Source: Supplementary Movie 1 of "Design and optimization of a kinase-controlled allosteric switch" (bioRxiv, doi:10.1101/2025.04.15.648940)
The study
The authors build protein domains meant to change shape when a chosen kinase phosphorylates them, insert them into target proteins, and test in cultured cells whether the kinase then controls the target.

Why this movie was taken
It tests the switch in a second kind of target, a nanobody against endogenous F-actin, fused to TagRFP. This version (v3, PRTP) carries an intact ERK phosphorylation site; no MEK inhibitor is present. Live HEK293T cells, starved overnight in serum-free medium, were filmed by spinning-disk confocal microscopy with a 60x oil objective. Left panel: the nanobody (TagRFP), in greyscale. Right panel: the same field, ErkKTR-iRFP, a reporter that is exported from the nucleus when ERK is active. Nanobody was introduced by transient transfection. One frame every 30 s, clock 00:00 to 24:30 min; serum was added about 2.5 min after imaging began, and a "+ serum" label marks its presence. The scale bar length is not stated for the movie.

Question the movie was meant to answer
Does the distribution of the nanobody within cells change after serum, and if so when, where, and how does it compare in time with the ERK reporter?

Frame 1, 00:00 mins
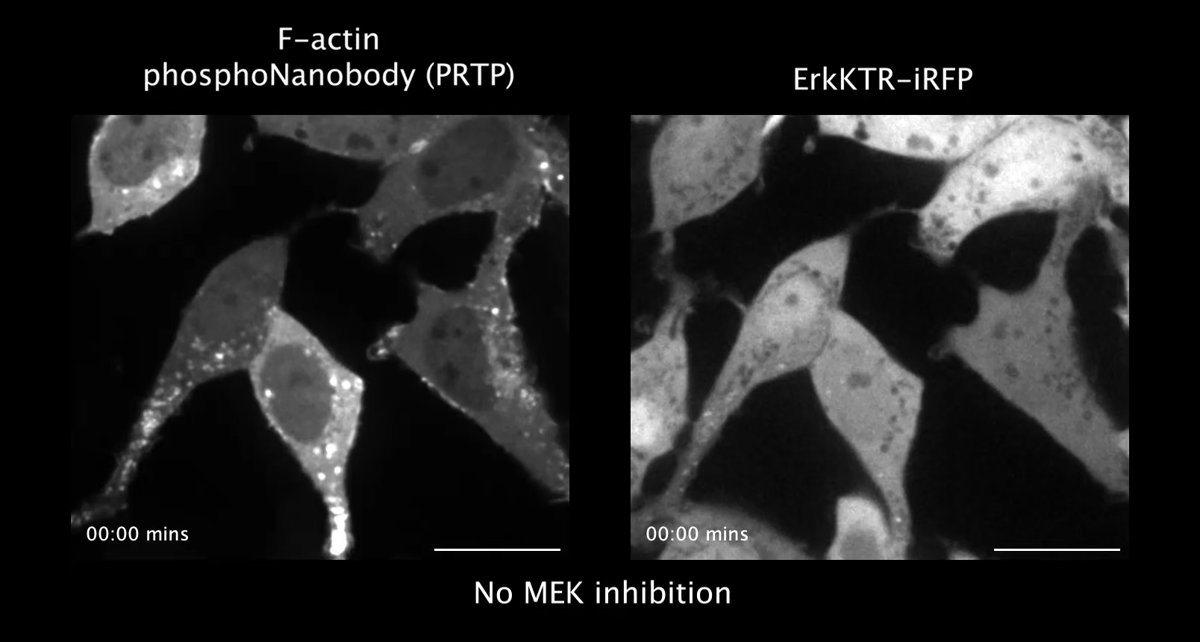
These HEK293T cells carry two readouts of one pathway. Serum growth factors normally activate receptors that signal through Ras, Raf and MEK to ERK, which then phosphorylates its targets in cytoplasm and nucleus. ErkKTR reports that activity by leaving the nucleus when phosphorylated. The nanobody carries an inserted switch with an ERK site (PRTP), so phosphorylation should change the switch's shape and, by design, the nanobody's grip on F-actin, much of which lies in the cortex beneath the plasma membrane. Adding serum tests whether the nanobody relocates, and whether it does so with the KTR.

Before serum, ERK activity appears low: the KTR fills nucleus and cytoplasm almost evenly, sparing the nucleoli, and is slightly nuclear-enriched in the elongated cell left of centre. Nuclear export is therefore not dominating, as expected after starvation.

The nanobody is mostly diffuse in the cytoplasm and dimmer in the nucleus, with only faint, patchy enrichment along some cell edges, so most of it is probably not bound to cortical actin. Its bright puncta cluster where the KTR shows small dark vacancies, notably in the right-hand cell. They are probably lysosomes or endosomes retaining TagRFP, though aggregates or actin-rich vesicles remain possible. Expression varies between the transfected cells.

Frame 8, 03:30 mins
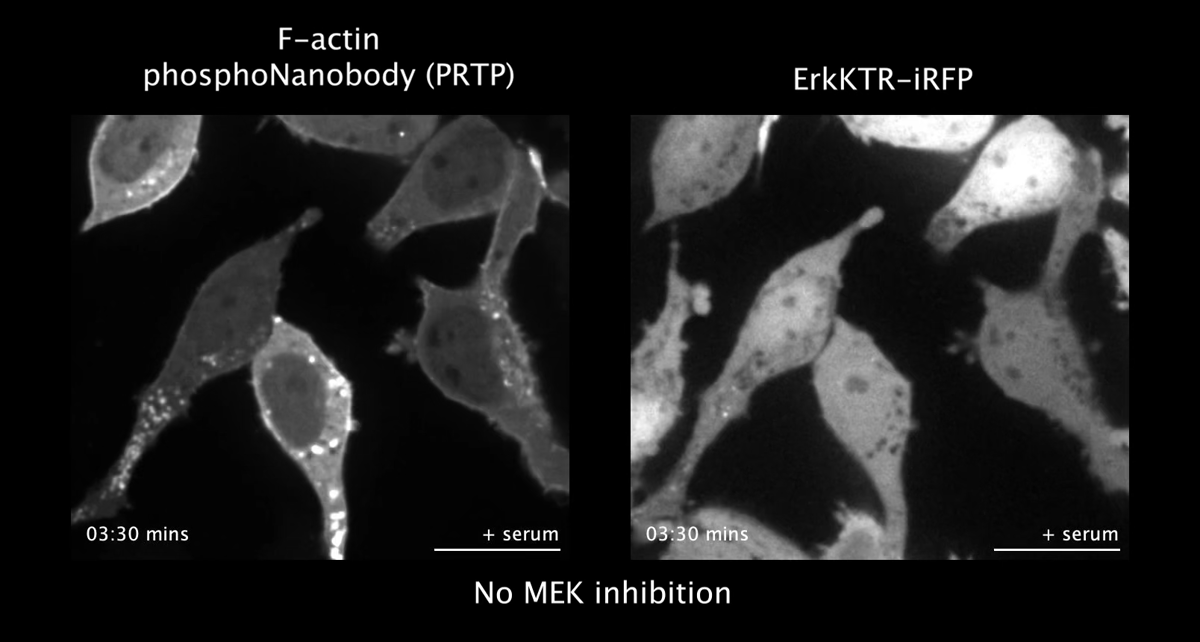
Within about a minute of serum, the cells contract, well before the KTR reports any ERK response. Before addition their outlines were nearly steady. By 03:30 the right-hand cell has pulled in its broad flanks and grown small bleb-like protrusions, neighbouring cells have narrowed, and the elongated cell left of centre has lost its thin link to the upper cell, leaving a bulb-tipped process. Serum lipids such as LPA and S1P are known to activate RhoA and ROCK this quickly, so myosin-driven cortical tension is the probable cause; receptor-driven contraction and blebbing in HEK293 cells needs Rho and ROCK (PMC3179504).

The nanobody now traces thin rims along several cell edges, clearest in the right-hand and upper-left cells and first hinted at by 03:00. The KTR, a soluble protein in the same cells, shows no matching rim, so thicker or steeper edges do not explain the enrichment. The KTR still fills the nuclei, so denser cortical F-actin could account for it without phosphorylation of the switch. ERK could also be starting to act before KTR export becomes visible; these frames cannot separate the two.

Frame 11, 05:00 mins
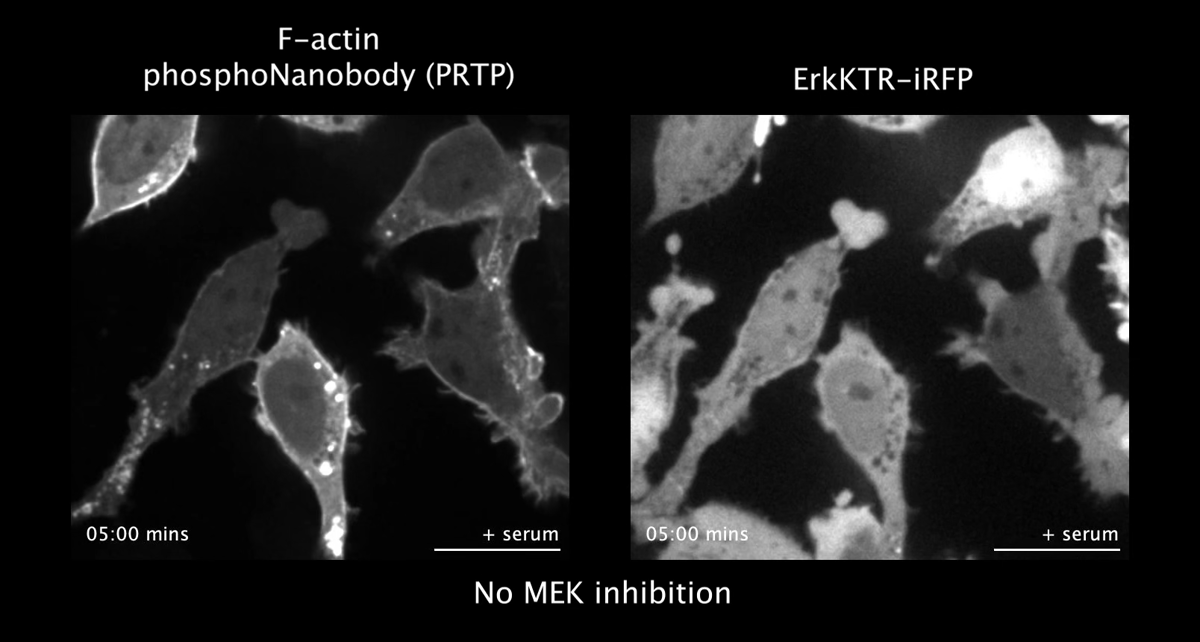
ERK activity now becomes visible, about two minutes after serum. In the right-hand cell the KTR nucleus begins to darken relative to the cytoplasm by 04:30 and is clearly depleted at 05:00. The central and upper-left cells are just starting, the elongated cell has lost its slight nuclear enrichment, and the bright upper-right cell still holds KTR in its nucleus, so the response is probably not synchronous, although that nucleus is too near display saturation to show a small early loss.

The nanobody rims sharpen over the same interval, most clearly in the upper-left, central and right-hand cells. The upper-left cell orders the two events: its lower-edge rim already exceeds its cytosol at 03:30 and keeps growing, whereas its nuclear KTR first falls at about 05:00. Because KTR readout also requires nuclear export, cytoplasmic ERK could be phosphorylating the switch before the KTR visibly moves, but stronger cortical actin assembly would look similar.

Contraction continues as blebbing. The elongated cell's tip swells into a lobed bulb filled with both probes but with little nanobody rim, as expected where membrane has detached from its cortex. Blebs on the right-hand cell, first seen at 04:00, are outlined by nanobody a minute later, probably as F-actin reassembles beneath their membrane.

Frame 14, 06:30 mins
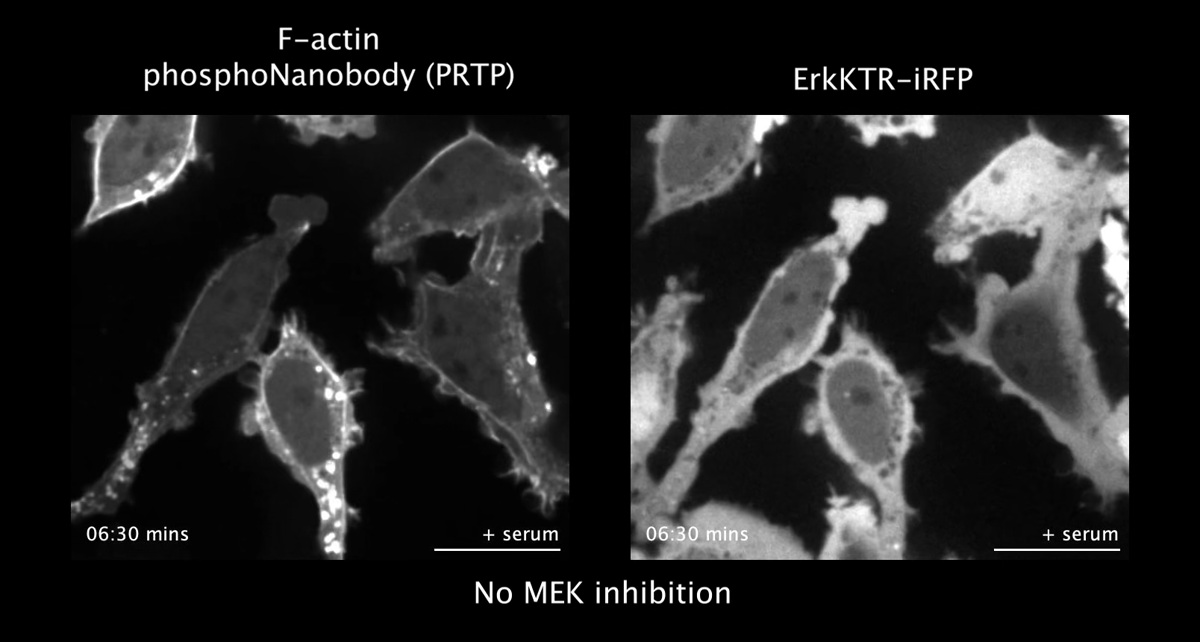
ERK activation now spreads through the field, with each cell on its own schedule. The right-hand nucleus keeps losing KTR, the elongated and central nuclei are clearly darker than their cytoplasm by 06:00, and the upper-left nucleus has lost about half its KTR signal by 06:30. The upper-right cell visibly loses its nuclear excess between 05:30 and 06:30, ending nearly even; display saturation before then could hide an earlier start.

The upper-right cell gains a crisp nanobody rim over the same interval, and the upper-left cell's rim is now strong, consistent with phosphorylation of the switch promoting actin binding. The match is imperfect, though: the elongated cell exports KTR strongly yet has only a faint rim. Differences in cortical actin or nanobody expression could explain this. Nanobody also marks fine strands where the right-hand and upper-right cells meet, and finger-like protrusions on the central cell, probably F-actin bundles.

The right-hand cell's nanobody-outlined blebs collapse into compact bright spots between 05:30 and 06:30, as expected when a rebuilt actomyosin cortex retracts them. The elongated cell's bulb still lacks a clear rim, but nanobody concentrates at its neck.

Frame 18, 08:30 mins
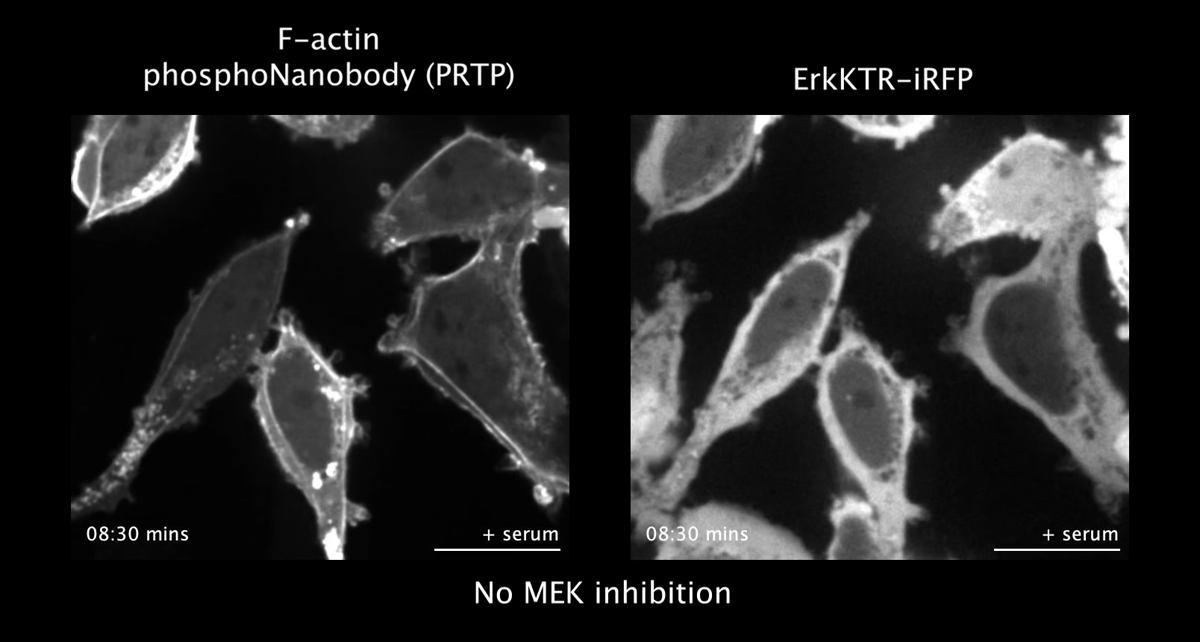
ERK output nears its first peak, and the last responder has joined. KTR falls below cytoplasmic level in the upper-right nucleus from about 07:30, though only modestly. The upper-left, right-hand, elongated and central nuclei are strongly depleted, and by 08:30 the first three are changing little, while the central one is still losing KTR slowly.

The nanobody rims become more continuous. The right-hand cell gains smooth lines along its long lower flank and the concave edge facing the gap, and the elongated cell now has a thin, nearly complete outline. That weakens its earlier mismatch with KTR. Its interior also looks dimmer, but it was already dimming before serum, so bleaching contributes and movement from cytosol to cortex cannot be read from it.

Blebs show cortex being rebuilt. The elongated cell's bulb shrinks from 07:00, gains a nanobody outline at 07:30, then collapses into bright spots. The upper-left cell pushes out a large lobe, almost rimless at 07:00, that is strongly outlined by 08:30 while the older nanobody line persists inside it. KTR fills the lobe at the level of this cell's cytoplasm, so it is probably a bleb lifted off the old cortex and building a new one.

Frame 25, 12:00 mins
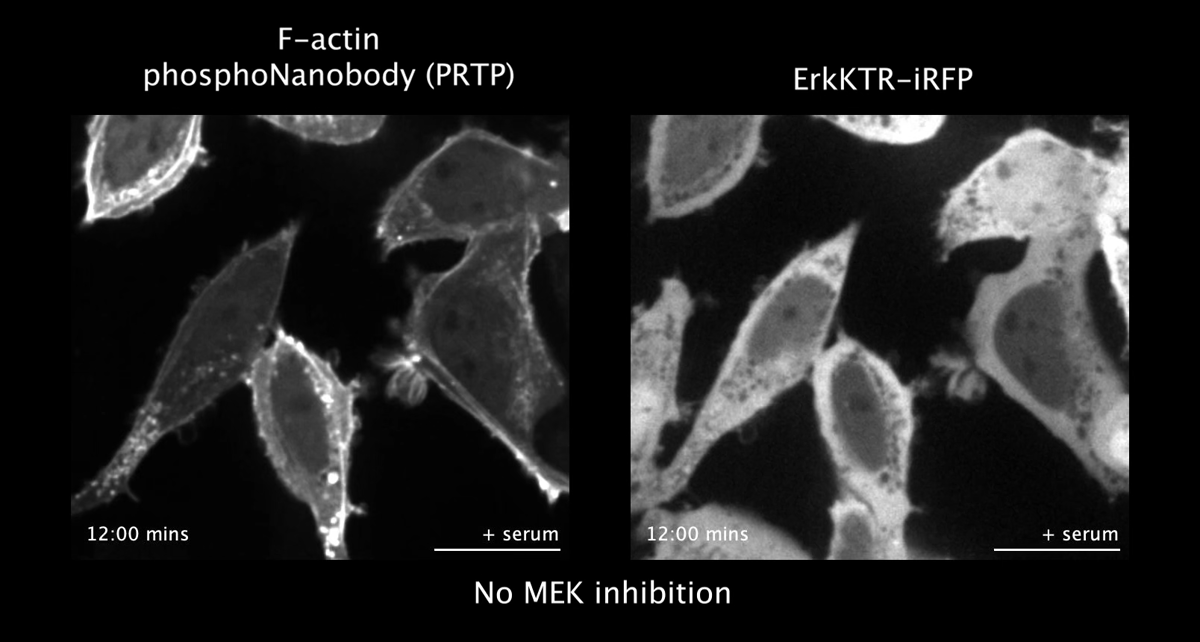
The contractile phase is easing, and ERK output passes its first peak in several cells. The elongated cell's bulb remnants disappear and its tip tapers to a clean point by 11:30; the upper-right cell loses most of its corner blebs. A neighbour at the left edge with KTR but little visible nanobody still makes one large bleb at 09:00, gone by about 11:00. RhoA–ROCK tension is probably falling.

From 11:00 the right-hand cell pushes out petal-like lobes at its corner. They contain both probes, with nanobody strongest at their base, and may be Rac-driven ruffles, though clustered blebs are possible.

Nuclear KTR is lowest at about 08:00–10:00, then starts to return in the right-hand and upper-left cells, both still depleted at 12:00, and in the upper-right cell, which is nearly even again. The elongated and central nuclei stay dark. Feedback or phosphatases may be starting to lower ERK activity. Nanobody rims persist as blebbing declines, including parallel lines along the right-hand cell's lower flank, and the upper-left cell's rim is at its brightest around 09:30–12:00. Acute blebbing alone therefore does not explain them, but ERK-switched binding and lasting cortical F-actin remain unseparated.

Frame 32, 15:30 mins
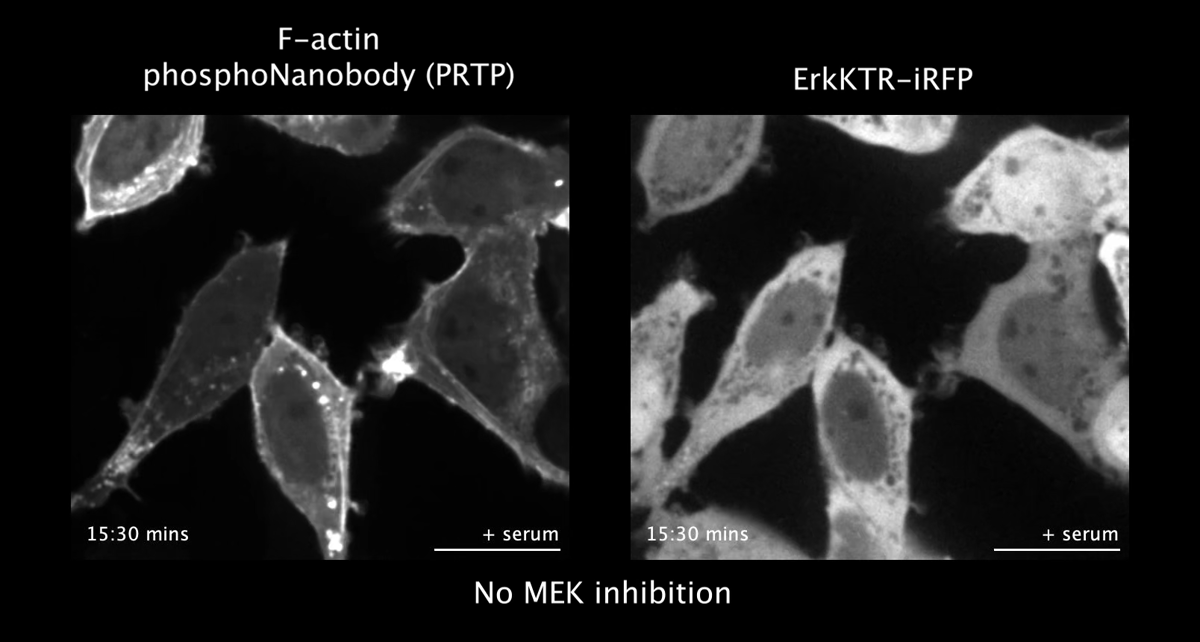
ERK output eases in four of the five cells that can be followed. KTR returns toward the nucleus in the right-hand, elongated, upper-left and upper-right cells; the upper-left nucleus is now almost even with its cytoplasm, while the elongated one turns slightly darker again after 14:00. The central nucleus stays strongly depleted. The nuclear nanobody signal does not rise in the right-hand or upper-left cell, so cytoplasm blurring into the nuclear image is an unlikely cause. Negative feedback or phosphatases probably lower ERK activity after its first peak; growth-factor activation of the pathway is typically transient (PMC4023404).

The upper-left cell nevertheless keeps a clear, multi-stranded nanobody rim, so cortical enrichment outlasts most of its KTR export. Slow release of the nanobody or dense cortical F-actin could hold it there.

The right-hand cell's corner gathers nanobody into an intense, compact patch by 13:00 that persists, while KTR there stays dim in thin, changing folds. Extra cell volume therefore cannot explain the patch; dense F-actin in ruffles or retracted blebs probably does, and ERK need not be locally higher. Along this cell's lower flank the compact lines spread into several fainter strands, and the central cell's clumpy upper rim smooths.

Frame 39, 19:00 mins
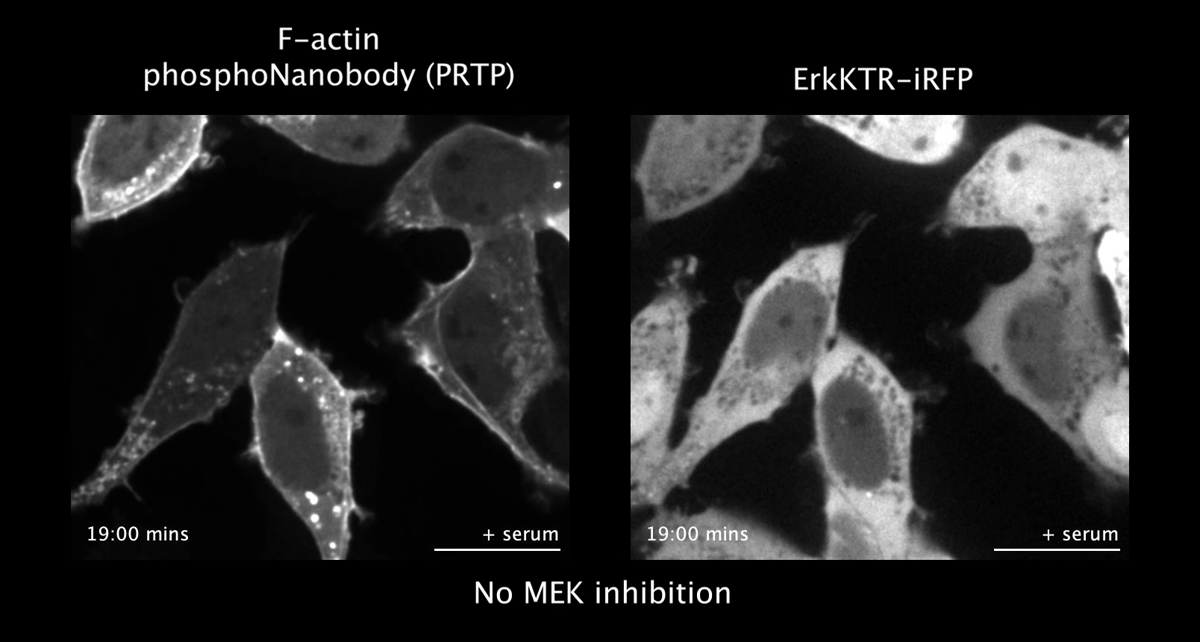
The right-hand cell dismantles its ruffling corner and appears to take up fluid there. At 16:00 a round KTR-free vesicle appears at the cell edge, at the base of the ruffle and beside the dense nanobody patch, and it stays just inside the edge through 19:00. Macropinosomes form when actin-rich ruffles close (PMC8355319), so this is probably one, although no fluid tracer proves uptake. The patch lasts until 18:00, then shrinks abruptly to a streak by 18:30 and a modest spot at 19:00, as the thin KTR-containing folds beyond it disappear. Rapid F-actin disassembly or retraction is the likely cause, since slow bleaching could not do this in one spot within a minute.

KTR return to the right-hand nucleus levels off by 16:00–17:30, and the nucleus then darkens again by 19:00, suggesting a renewed rise in ERK activity. The nanobody line along this cell's lower flank brightens at the same time, though its strands also merge as the flank straightens. The upper-left nucleus stays close to even with its cytoplasm while that cell keeps a strong rim, and the central cell, strongly KTR-depleted, keeps a thin flank rim. Rim strength therefore does not simply follow KTR, and local actin remodelling probably contributes.

Fine protrusions remain on the central cell and appear at the elongated cell's upper tip. The central cell's KTR-dark vesicles become more conspicuous, perhaps from macropinocytosis or endosome fusion.

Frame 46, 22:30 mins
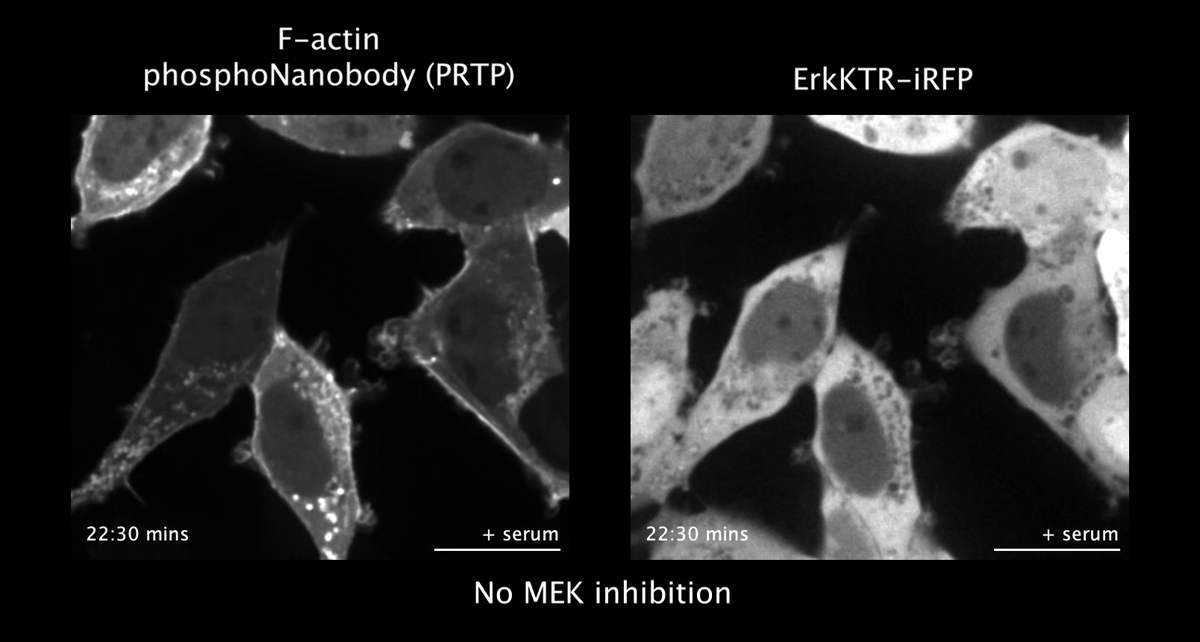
The right-hand cell re-forms its protrusive corner, so the collapse by 19:00 was a pause rather than an end. Faint projections persist there at first, then from about 21:00 small lobes multiply into a petal-like cluster. Both probes faintly outline the lobes, and nanobody forms only small spots at their base, without the earlier dense patch. Repeated actin-driven ruffling is likely, although clustered blebs remain possible. The KTR-free vesicle that formed at this corner moves deeper into the cytoplasm by 22:30, as a macropinosome would.

This cell's nucleus becomes steadily more KTR-depleted by 20:00–22:30, approaching its first minimum, so ERK output is probably rising again. The upper-right nucleus, nearly even before, also becomes slightly darker than its cytoplasm, and the upper-left nucleus begins to lose KTR again. A second, weaker wave of ERK activity across cells would fit; both right-side nuclear borders sharpen, so a focal shift could contribute. The central and elongated nuclei stay depleted.

Nanobody concentrates along the right-hand cell's lower flank into one smooth line, brighter than at 19:00 against the cell interior, in step with its renewed KTR export. The upper-right cell's rim is modest and the elongated cell's faint, but neither weakens relative to its interior. Cortical enrichment thus lasts about 20 minutes after serum.

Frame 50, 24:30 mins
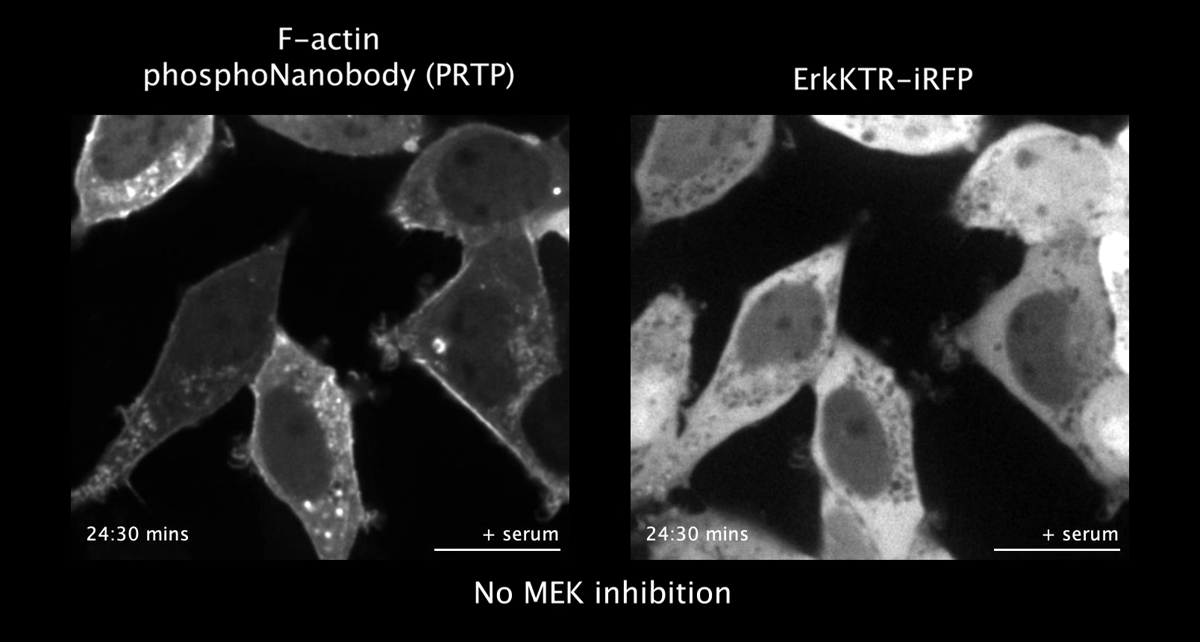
The right-hand cell keeps remodelling its actin as the film ends. Its petal-like cluster shrinks by 23:30 to a narrower, jagged protrusion, then persists as small, changing folds, fitting repeated ruffling and retraction. Just inside this corner, nanobody brightens from 23:00 into a partial ring with bright spots at 24:30. It coincides with a faint KTR-poor spot that first separates at 23:00 from the larger vesicle beside it, which itself has no such coat and is last clear at 23:30. Nanobody therefore gathers on or in a second, small compartment. An F-actin coat on an endosome or new macropinosome is plausible; retained TagRFP or an aggregate could look similar.

ERK output persists about 22 minutes after serum but differs between cells: the right-hand, central and elongated nuclei remain KTR-depleted, the upper-left one is moderately darker again and the upper-right one only slightly. Nanobody still lines the right-hand cell's lower flank, now its brightest rim of the film. Other rims are dimmer in absolute terms, but on the upper-left, central and elongated cells' left flanks they still stand out from the cell interior as clearly as at 12:00, so bleaching probably explains much of the dimming. This movie thus shows lasting cortical enrichment accompanying ERK activity, but its onset alongside rapid contraction leaves causation open.

